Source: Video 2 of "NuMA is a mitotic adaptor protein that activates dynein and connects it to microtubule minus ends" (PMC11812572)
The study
The authors use purified proteins and TIRF microscopy, with no cells, to test how the human mitotic protein NuMA interacts with microtubules and with the motor dynein.

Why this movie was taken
It belongs to assays in which microtubules are nucleated by human γ-tubulin ring complex (γTuRC, 2 nM, mBFP-tagged) fixed to the glass, in the presence of full-length NuMA and two enzymes: spastin (10 nM, microtubule severing) and KIF2A (20 nM, microtubule depolymerase). Magenta: microtubules, from 11 µM pig brain tubulin partly labelled with Atto647. Green: mScarlet-NuMA, 30 nM; NuMA can also stick nonspecifically to the glass. γTuRC has no colour of its own named in the caption. Single panel, imaged at 33°C. Green, yellow and white arrows were added by the authors to mark example microtubules. The printed clock runs from 0 to 20 min; the file has 599 frames. The caption's rate of 2 fps does not fit this. Scale bar 5 µm.

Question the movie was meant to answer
How do the γTuRC-nucleated microtubules and their ends behave over time with both enzymes present, and where and when, if at all, does NuMA bind them?

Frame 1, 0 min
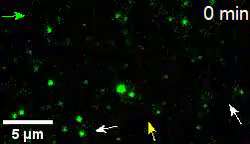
This is a minimal, cell-free spindle-pole module. Human γTuRC, fixed to the glass, templates microtubules and caps their minus ends, so growth should occur by tubulin adding at the free plus end. Spastin cuts the lattice, exposing new plus and minus ends. KIF2A strips tubulin from microtubule ends; other work shows a preference for minus ends, against which a γTuRC cap gives protection. Severing could therefore turn an anchored, capped microtubule into one with an exposed minus end that shortens while the plus end grows. In mitotic cells NuMA concentrates at spindle poles, where minus ends gather. The assay asks whether full-length NuMA, without dynein here, binds these microtubules, and whether it favours the lattice, a γTuRC-capped end or a newly freed end.

At time zero, nucleation has not yet produced a resolvable microtubule: no filament is visible, even beside the authors' arrows, which presumably mark where examples will appear. γTuRC, not shown in its own channel, cannot be located. NuMA is already present as scattered puncta of very different brightness. With no filaments to bind, most are probably stuck nonspecifically to the glass, the brightest perhaps as clusters. These spots are the baseline: real microtubule binding must appear on, or move with, a filament.

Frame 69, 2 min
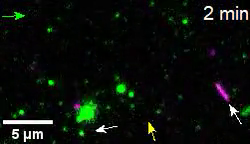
ΓTuRC has begun nucleating. A tubulin spot becomes distinct beside the right-hand white arrow at about 1 min and lengthens into a microtubule of roughly 2 µm, at about 1–2 µm/min. The end at the arrow stays put while the opposite end advances, as expected if surface-bound γTuRC holds and caps the minus end and tubulin adds at the plus end. The microtubule shows no cut or shortening, so spastin and KIF2A have not yet visibly acted on it; the cap probably shields the anchored end.

NuMA does not accumulate on this microtubule's lattice or at either end, which suggests that a young, probably capped minus end is not a strong NuMA site at 30 nM. A fainter tubulin spot nearby may be a second nucleation event. The large NuMA mass near the other white arrow appears abruptly and is probably an aggregate landing from solution; the tubulin spot at its edge could be a nascent microtubule or tubulin carried with it.

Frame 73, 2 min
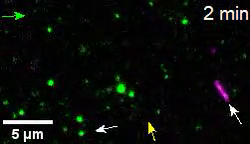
The NuMA aggregate was only passing through the evanescent field. It vanishes within one or two frames, and the tubulin spot at its edge goes with it. This corrects my earlier suggestion: the mass did not settle on the glass, and that tubulin was probably carried by or adsorbed to the clump rather than being a nascent microtubule. The compact NuMA spot left beside where the mass had been was already there before it arrived and holds its position, so it is NuMA stuck to the glass that the mass had been hiding.

The γTuRC-nucleated microtubule near the right-hand arrow stays essentially unchanged over these few seconds. Its arrow-side end remains fixed, and any growth at the opposite end is too small to separate from frame-to-frame flicker. Neither cutting nor shortening appears, and NuMA still does not accumulate on its lattice or ends. The fainter tubulin spot nearby persists without elongating, so whether it is a second nucleation event remains unsettled.

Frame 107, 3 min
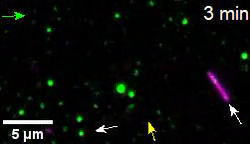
The γTuRC-nucleated microtubule keeps growing from one end, from about 2.3 to 3.5 µm in roughly a minute. The end at the right-hand arrow stays fixed while the opposite end advances fairly steadily, supporting the view that γTuRC holds the minus end and tubulin adds at the plus end. Spastin has not visibly cut the lattice. KIF2A produces no net shortening at either end, as expected if the cap shields the minus end and addition outpaces removal at the plus end.

NuMA still forms no lasting accumulation at the anchored end. Faint, pale flecks on the lattice toward the growing end come and go, so they could be brief, weak NuMA contacts or just background overlap. A bright NuMA spot lands away from the filament and stays there, probably stuck to glass.

The fainter tubulin spot fades without elongating, so it was probably adsorbed tubulin or a failed nucleus rather than a second productive nucleation.

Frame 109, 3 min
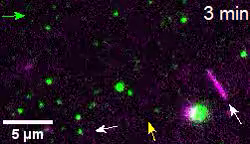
A second large NuMA clump with associated tubulin has come into the evanescent field about 2-3 µm from the γTuRC-nucleated microtubule. It appears within seconds, preceded only by a faint NuMA smear, so it probably arrived from solution rather than assembling on the glass. NuMA can self-associate, and such a clump could adsorb tubulin or short polymer. The tubulin lies mostly to one side of the NuMA, but if the clump moved between channel exposures, this offset need not reflect its structure. It does not touch the filament, so it is not evidence of NuMA binding to a microtubule end.

The microtubule stays about 3.5 µm long. Its anchored end seems to withdraw from the arrow, but the surface-bound NuMA spots shift equally, so this is field drift rather than KIF2A-driven minus-end shortening. Spastin has made no visible cut, and the pale NuMA signal at the growing end remains too weak and brief to count as binding.

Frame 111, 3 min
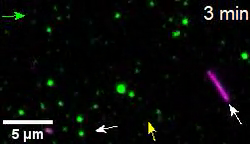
The second NuMA clump, like the first, was only a visitor from solution. Its NuMA leaves the evanescent field within seconds, a compact tubulin spot is briefly left at the site, and then that disappears too. Tubulin that failed to lengthen or stay was probably adsorbed to the clump or a short scrap of polymer, not a γTuRC-nucleated microtubule.

The anchored microtubule is unaffected and remains about 3.5 µm long. Both its ends shift slightly together with the glass-bound NuMA spots, so this is again drift. Spastin has made no visible cut, and KIF2A has caused no net loss at either end, consistent with an intact γTuRC cap.

A faint pale signal now recurs at the growing end, so "brief" in my last note was too strong. It could be a little NuMA there or a dim glass-bound spot beneath the tip; following further growth would tell them apart. The anchored end remains free of clear NuMA accumulation.

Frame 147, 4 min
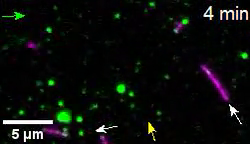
ΓTuRC nucleation is becoming more widespread. Near the scale bar, a tubulin spot lengthens into a microtubule of roughly 2 µm, one end staying put while the other advances toward the left-hand white arrow. Another short filament emerges below that arrow and runs out of the field, so its polarity is unclear.

The first microtubule grows from about 3.4 to 4.2 µm at its presumed plus end, most visibly late in the interval. Spastin makes no visible cut, and KIF2A causes no net shortening, consistent with a capped minus end and tubulin addition outpacing loss.

The pale NuMA-like signal on this filament is now slightly behind the advanced tip, near the tip's former position. It therefore does not track the growing end; it is either held on the lattice or stuck to glass beneath it. The second microtubule's growing end likewise reaches a pre-existing NuMA spot, so overlap there is not clear binding.

The newly arrived large NuMA clump and two compact tubulin patches elsewhere may be passing aggregates.

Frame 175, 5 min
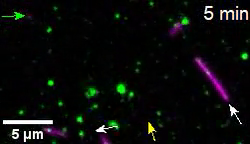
ΓTuRC-nucleated microtubules are still in net growth, with no visible severing by spastin. The first filament lengthens from about 4.2 to 5.1 µm in roughly a minute. Its arrow-side end stays put, so tubulin addition at the presumed plus end still outpaces any KIF2A-driven loss. The filament near the scale bar gains little.

The tubulin patch near the upper-right NuMA spot persists, lengthens to about 1.5 µm and changes angle, with its NuMA-side end staying nearby. This corrects my passing-aggregate reading: it is probably a short microtubule tethered at one end and swinging at the other. γTuRC or the neighbouring NuMA could be the tether. The other patch and the large NuMA clump do leave.

NuMA-like flecks flicker on the first lattice. The clearest keeps its position while the tip grows away, so it is not tip-tracking; weak lattice binding or NuMA on the glass beneath both remain possible. Pale signal also flickers along the scale-bar filament, but neither end of the first holds a lasting NuMA accumulation.

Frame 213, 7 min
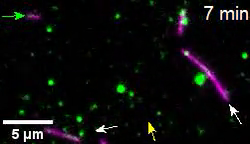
ΓTuRC-seeded growth now involves more sites. Beside the green arrow, a faint tubulin spot lengthens into a microtubule of about 1.4 µm, its arrow-side end holding still. The first microtubule grows from about 5.1 to 6.7 µm and the scale-bar one from about 2.2 to 3.8 µm, each from one end. Tubulin addition there still outpaces any KIF2A loss, and spastin has not visibly cut either. The filament at the lower field edge does retreat from view; end shortening or movement could explain this.

The first filament bows abruptly as a large NuMA clump lands beside it. The persistent mid-lattice fleck stays at the bend, suggesting local attachment, though NuMA on the glass could provide it. A brighter NuMA spot appears just behind the growing tip, too recently to call stable binding.

The short upper-right microtubule swings round and lengthens to about 2.5 µm. NuMA signal overlaps its upper end repeatedly, making end binding plausible, but its polarity and the adjacent glass-bound spot leave this unsettled.

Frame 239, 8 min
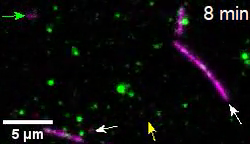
Plus-end assembly still outpaces disassembly on the first γTuRC-seeded microtubule. It grows from about 6.7 to 8 µm in roughly a minute while its arrow-side end stays put. Spastin has made no visible cut, and KIF2A has not shortened the anchored end. The filament near the scale bar gains only a few tenths of a micrometre. The green-arrow microtubule flickers and dims without net growth.

NuMA behind the first filament's growing tip advances with it for about 40 s, then fades and is absent by the end. That motion argues against a glass-bound spot and points to brief, weak association near the presumed plus end, so my earlier view that the tip signal never tracks was too general. The mid-lattice fleck does not move, leaving lattice binding and glass unresolved. The filament stays bowed after the large NuMA clump leaves within seconds, so the clump is not needed to hold the bend.

NuMA at the upper-right microtubule's upper end also disappears, weakening the case for stable end binding there. The filament at the lower edge leaves view, cause unclear.

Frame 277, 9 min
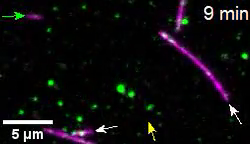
Plus-end assembly still dominates, and γTuRC nucleation adds another site. The first microtubule grows from about 8 to 9.6 µm while its arrow-side end stays put. The green-arrow filament resumes growth, to about 1.8 µm, and the scale-bar filament lengthens out of the field. Beside the left-hand white arrow a tubulin spot becomes a microtubule of about 2 µm, extending away from the arrow. The arrow therefore probably marks this new anchored end, not the scale-bar filament. Spastin has made no visible cut.

NuMA builds up near the first filament's presumed plus end within the last half-minute, brightens, then dims and spreads into patches just behind the tip. No spot lay there beforehand, so this is probably real but changeable lattice binding; the anchored, presumably capped end stays bare. On the new filament, one NuMA signal overlaps an older glass-bound spot, while another at its advancing end is new.

The upper-right filament now leaves the field above, and its lower end shifts upward, so sliding and shortening cannot be separated.

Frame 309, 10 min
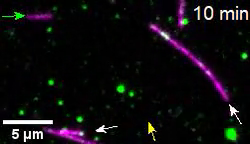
Release from γTuRC now seems to reach the microtubule beside the left-hand white arrow. Late in the interval, within about 8 s, its arrow-side, presumed minus end moves about 1 µm away from the arrow. Its far end moves forward by nearly the same distance and the filament keeps its length of roughly 2.5 µm, while the field stays steady. It therefore slides off its anchor; it does not lose polymer from that end. Detachment at the γTuRC-microtubule interface would fit. In other work, spastin and KIF2A together released almost 40% of γTuRC-nucleated microtubules, against 1–2% with either alone, and did so more often than they cut the lattice [PMC10450741]. Neither the cap nor a cut is resolved here. The bright NuMA spot where the end comes to rest does not travel with the filament, and a spot was stuck there before the filament formed, so it is not evidence of NuMA recruitment to a freed minus end.

Elsewhere assembly continues: the first microtubule grows from about 9.6 to 10.7 µm and the green-arrow one from 1.8 to 2.5 µm, both still anchored. NuMA on the first filament varies in brightness but stays put as the tip moves ahead, so this patch is not tracking the plus end; lattice binding is likely, with attachment to glass still possible.

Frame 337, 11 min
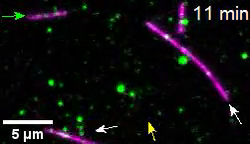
The microtubule released beside the left-hand white arrow now disassembles completely. Over about half a minute it shortens mainly from its far, presumed plus end, from about 2.4 to 1.5 µm, then thins and is lost within about 10 s, while its crossing neighbour survives. Plus-end catastrophe on a filament no longer held by γTuRC would fit. The neighbour brightens briefly at the moment of loss, so part of the filament may have folded onto it, and KIF2A may also have contributed. NuMA puncta remain where the filament lay, including near its former arrow-side end, so at least some were glass-bound; this further weakens the case for minus-end binding there.

The first microtubule loses about 0.7 µm at its presumed plus end, then regrows to about 11.2 µm, a brief shortening and rescue. Its NuMA patch shrinks to a steady spot as the tip advances, so it is not tip-tracking. Its anchored end stays put and bare.

The green-arrow microtubule grows from 2.5 to about 4 µm, with faint NuMA flecks on its lattice. The upper-right filament's lower end advances to touch the first microtubule as its upper end comes down into view, so the whole filament is probably sliding. The lower end then draws back about 0.7 µm.

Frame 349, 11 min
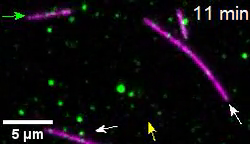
Plus-end assembly continues quietly for a few more seconds: the green-arrow microtubule grows from about 4 to 4.5 µm and the first from about 11.2 to 11.5 µm, both with the arrow-side end held. Spastin makes no visible cut, and KIF2A causes no shortening at these presumed γTuRC-capped ends.

The short upper-right microtubule swings around a point beside the bright glass-bound NuMA spot. Its upper end moves down into clear view and its lower end moves toward the first microtubule, while its length stays near 3 µm. This is therefore mainly movement, as its earlier approach probably was. NuMA or a nearby surface contact could be a loose pivot.

NuMA appears at this filament's lower end, lasts several frames, then dims; it shows up only briefly at the upper end. Contact with ends is thus plausible but short-lived, and polarity remains unknown. The first filament's lattice spot flickers in place, and its anchored end stays bare.

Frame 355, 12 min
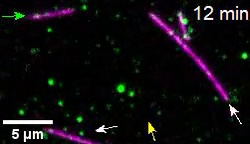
The first microtubule relaxes rather than grows. Its bow partly straightens and its free end swings about 0.8 µm, while the anchored end stays put and the length remains near 11.5 µm. Release of a weak surface contact is one possible cause. The swing also tests its NuMA spot: the spot shifts about 0.3–0.4 µm with the lattice, at a constant distance from the anchored end, while glass-bound NuMA stays still. This favours real lattice binding and weakens my earlier alternative that NuMA on the glass lay beneath it. It also suggests that NuMA can hold a lattice site without tracking the tip.

On the green-arrow microtubule, a pale NuMA-like signal now recurs close to the arrow-side, presumed minus end. That end looks dimmer, but no cut or clear shortening can be resolved.

NuMA persists and brightens at the upper-right filament's lower end. The last increase coincides with extra NuMA appearing alongside, so a landing clump may contribute; polarity remains unknown.

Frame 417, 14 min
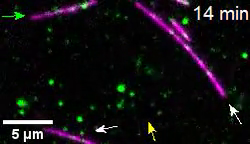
The first microtubule now begins to lose its presumed minus end slowly while its plus end grows. The arrow-side end holds until about 12.5 min and then retreats about 0.5 µm, although glass-bound NuMA, a steady NuMA fleck about 3 µm along the lattice and the tubulin pattern along the filament all hold position. That favours subunit loss over sliding. KIF2A acting after cap loss could explain it, but no cut is resolved and the end stays bare of NuMA. The plus end advances about 1.8 µm, leaving the older lattice NuMA in place.

The green-arrow microtubule grows from about 4.7 to 6.9 µm. Its plus end runs over a pre-existing NuMA spot, so that brightening is probably overlap. The pale signal near its arrow-side end has gone, weakening the hint of minus-end binding.

The short upper-right filament loses about 2 µm from its upper end within about 12 s while its lower end stays nearby. It then regrows steadily from that upper end to nearly 3 µm alongside the first. This is best read as catastrophe and rescue at a plus end, which makes the lower end the likely minus end. NuMA lingers at its lower end, brightens briefly at the upper, then fades: still transient contact. Another microtubule tip with pale NuMA dips into view at the upper edge.

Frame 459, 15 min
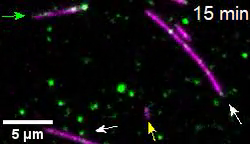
Plus-end catastrophe and rescue now dominate, and a second presumed minus end starts to recede. The first microtubule falls from about 13 to 10 µm from its far end, then regrows to about 11.4 µm. Its arrow-side end retreats another 0.3–0.4 µm. A pale NuMA-like signal newly appears there late on and lasts into the present: the first hint of NuMA at this receding end, possibly after γTuRC cap loss, although no cut is resolved. The lattice NuMA nearer the plus end survives the shortening.

On the green-arrow microtubule the arrow-side end leaves its long-held position and retreats about 0.4 µm while NuMA patches further along stay put, again favouring loss of subunits; it shows at most faint, intermittent NuMA. The other end abruptly loses about 1.5 µm, stopping at the NuMA spot it had overrun. The pause could reflect NuMA stabilisation or a tether, since that spot was stuck to the glass before the microtubule arrived; one coincidence proves little.

On the short upper-right filament, the lower end holds while the upper end collapses and partly regrows, again dynamic instability. NuMA brightens at the upper end before collapse and is then lost.

Above the yellow arrow, a tubulin spot lengthens to about 1.2 µm, probably a new γTuRC nucleation.

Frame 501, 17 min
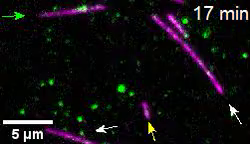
Plus ends keep switching between growth and catastrophe, while the presumed minus ends erode slowly. The first microtubule grows about 0.6 µm at its far end, abruptly loses nearly 2 µm, then begins regrowing, ending near 10.4 µm. NuMA flares at its advancing tip for several seconds just before the collapse, so plus-end contact occurs without preventing catastrophe. Its arrow-side end barely moves, and the pale NuMA signal there is soon lost, so my hint of NuMA at this receding end amounts to brief contact at most. The older NuMA patch nearer the plus end disperses before the collapse, but the fleck nearer the anchored end persists.

The yellow-arrow microtubule shrinks almost to nothing, then regrows to 1.7 µm from the same place without NuMA. A retained γTuRC template probably explains this.

The green-arrow microtubule outgrows its NuMA patch by about 2 µm, with weak NuMA near the advancing tip, while its arrow-side end retreats 0.6–0.7 µm. The patch stays put as that end moves, so gradual KIF2A stripping after cap loss fits better than sliding; the end stays bare.

The upper-right filament regrows at its upper end. NuMA flashes there, but recurs at the slower, possibly minus, lower end and is clearest there now.

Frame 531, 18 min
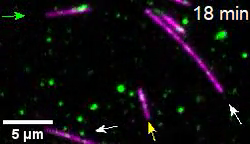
Plus-end catastrophe strikes again, and on the green-arrow microtubule it stops at NuMA. Within about 10 s its far end loses roughly 2 µm, halts at the persistent NuMA patch, then regrows about 0.5 µm past it. This is the second collapse to stop there. NuMA could stabilise or rescue the end locally, but the stopping point matches a NuMA spot stuck to the glass before this microtubule reached it, so a surface tether would look the same. Its arrow-side end retreats about 0.7 µm, most of it in a burst of some 15–20 s beginning around the collapse, while the patch stays put. That fits loss from an uncapped minus end that carries no NuMA. In other work, slow KIF2A-driven minus-end loss is likewise interrupted by faster phases [PMC10450741].

The yellow-arrow microtubule grows from 1.7 to 3.2 µm with its base held, as expected if γTuRC still caps it. The first grows from about 10.4 to 11.1 µm, its lattice fleck unmoved. No spastin cut is visible.

On the upper-right filament, NuMA leaves the lower end, returns mid-interval and persists as that end shifts about 0.5 µm upward late on. NuMA moves with it, supporting filament binding, but sliding and shortening remain inseparable.

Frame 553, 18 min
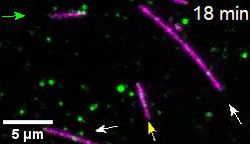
Plus-end catastrophe now nearly removes the short upper-right microtubule. Its lower end first creeps back about 0.5 µm, then in the last few seconds the roughly 2.5 µm of polymer above it disappears, leaving a compact tubulin remnant with pale NuMA signal at the lower end. A slow lower end and a fast-collapsing upper end support reading them as minus and plus, though detachment from the surface could also look this abrupt. NuMA fades from the lower end early, before that end retreats, so its contact there is again transient.

The green-arrow microtubule grows slightly, then loses about 0.7 µm and stops near its NuMA patch for a third time. As the filament shifts, much of that NuMA stays beside it, confirming that part was glass-bound and that only weaker signal sits on the lattice; this weakens the stabilisation argument further. Its bare arrow-side end erodes another 0.2–0.4 µm.

The first and yellow-arrow microtubules each gain about 0.6 µm. The first keeps its lattice fleck, and no spastin cut is visible.

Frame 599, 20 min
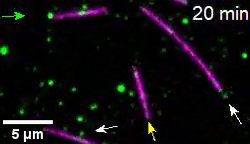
NuMA now gathers at an eroding, presumed minus end. On the green-arrow microtubule it appears within about 10 s at the previously bare arrow-side end, where no spot lay before, brightens and persists to the end of the movie. The spot wobbles sideways with that end, once by about 0.25 µm, while neighbouring glass-bound NuMA stays still, so it is probably attached to the microtubule itself. Erosion there, about 0.4 µm/min on average beforehand, becomes undetectable for the last 80 s or so. NuMA may recognise a minus end freed of γTuRC and hinder KIF2A, though shorter pauses also occurred without NuMA. The other end grows steadily, taking the filament from about 3.6 to 5.5 µm.

The yellow-arrow microtubule grows from about 3.7 to 5.4 µm with its base held and free of NuMA, fitting an intact cap. Weak NuMA recurs near its advancing tip, so binding is not minus-end exclusive.

On the first microtubule, a NuMA clump touches the lattice and leaves a fading spot. The plus end loses about 1.5 µm, then regains about 1 µm. NuMA just beyond its arrow-side end appears too late to judge. The upper-right remnant disappears without regrowing, and no spastin cut is resolved.

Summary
Glass-bound γTuRC templates microtubules whose anchored, presumed minus ends stay put while the opposite, plus ends add tubulin. The first appeared at about 1 min and reached 9.6 µm by 9 min; others followed at about 3–4, 6, 8 and 15 min. Until about 9 min assembly dominated, and KIF2A produced no clear loss at anchored ends. From about 10 min some anchors failed. The left white-arrow filament slid whole about 1 µm off its anchor and then disassembled by 11 min. The first microtubule lost about 1.2 µm from its anchored end after 12.5 min, and the green-arrow one about 2 µm after 14 min, while marks on their lattices stayed put. The yellow-arrow and scale-bar filaments kept their stable ends, probably still capped. Release by spastin and KIF2A at the γTuRC interface, then KIF2A stripping, would fit: in other work the pair released almost 40% of such microtubules, about five times more often than they cut the lattice [PMC10450741]. No cut was resolved here. Plus ends meanwhile alternated between catastrophe and regrowth. NuMA bound lattices weakly and patchily; many surrounding spots were stuck to glass, and large clumps merely passed through.

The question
Largely answered for behaviour, partly for NuMA. Microtubules grow from γTuRC with quiet anchored ends, then some presumed minus ends recede slowly while plus ends remain dynamic (3, 9, 14 and 20 min frames). Anchored ends mostly lack NuMA while stationary. The best case for recruitment to a freed minus end is the green-arrow microtubule: with no lasting NuMA there at 14 min, its receding end gains a bright spot just after 18 min that lasts to 20 min and moves sideways with the end, not with the glass. The paper's Videos 1 and 3 show NuMA on minus ends of seed-grown and laser-cut microtubules, which fits. NuMA at the first microtubule's receding end was brief at 15 min and lies just beyond it at 20 min. The held yellow-arrow base stays bare. Only one lasting event, NuMA on lattices and plus ends, and unseen γTuRC and severing prevent a firm conclusion about minus-end preference.

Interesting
1. On the green-arrow microtubule, plus-end collapse stopped three times at or near one NuMA patch (15–18 min). NuMA may stabilise the lattice, or a glass-held NuMA spot may tether it. Low confidence: a spot was stuck there before the filament arrived, and the first microtubule's collapses stopped repeatedly without a lasting NuMA patch at the stopping point. Compare rescue positions with and without NuMA on a passivated surface.

2. Erosion of that filament's presumed minus end, about 0.4 µm/min on average, became undetectable once NuMA appeared there (18–20 min). NuMA might shield the end from KIF2A, or simply arrive during one of its pauses. Low to moderate confidence, from one event. Measure minus-end loss before and after NuMA arrival over many ends, varying NuMA and KIF2A and imaging γTuRC.

3. The yellow-arrow microtubule shrank almost to nothing, then regrew from the same place without visible NuMA (15–17 min). γTuRC may retain a short stub or renucleate. Moderate confidence in regrowth from that site, low in mechanism. Image mBFP-γTuRC, and swap tubulin label after collapse to see whether any old polymer remains.

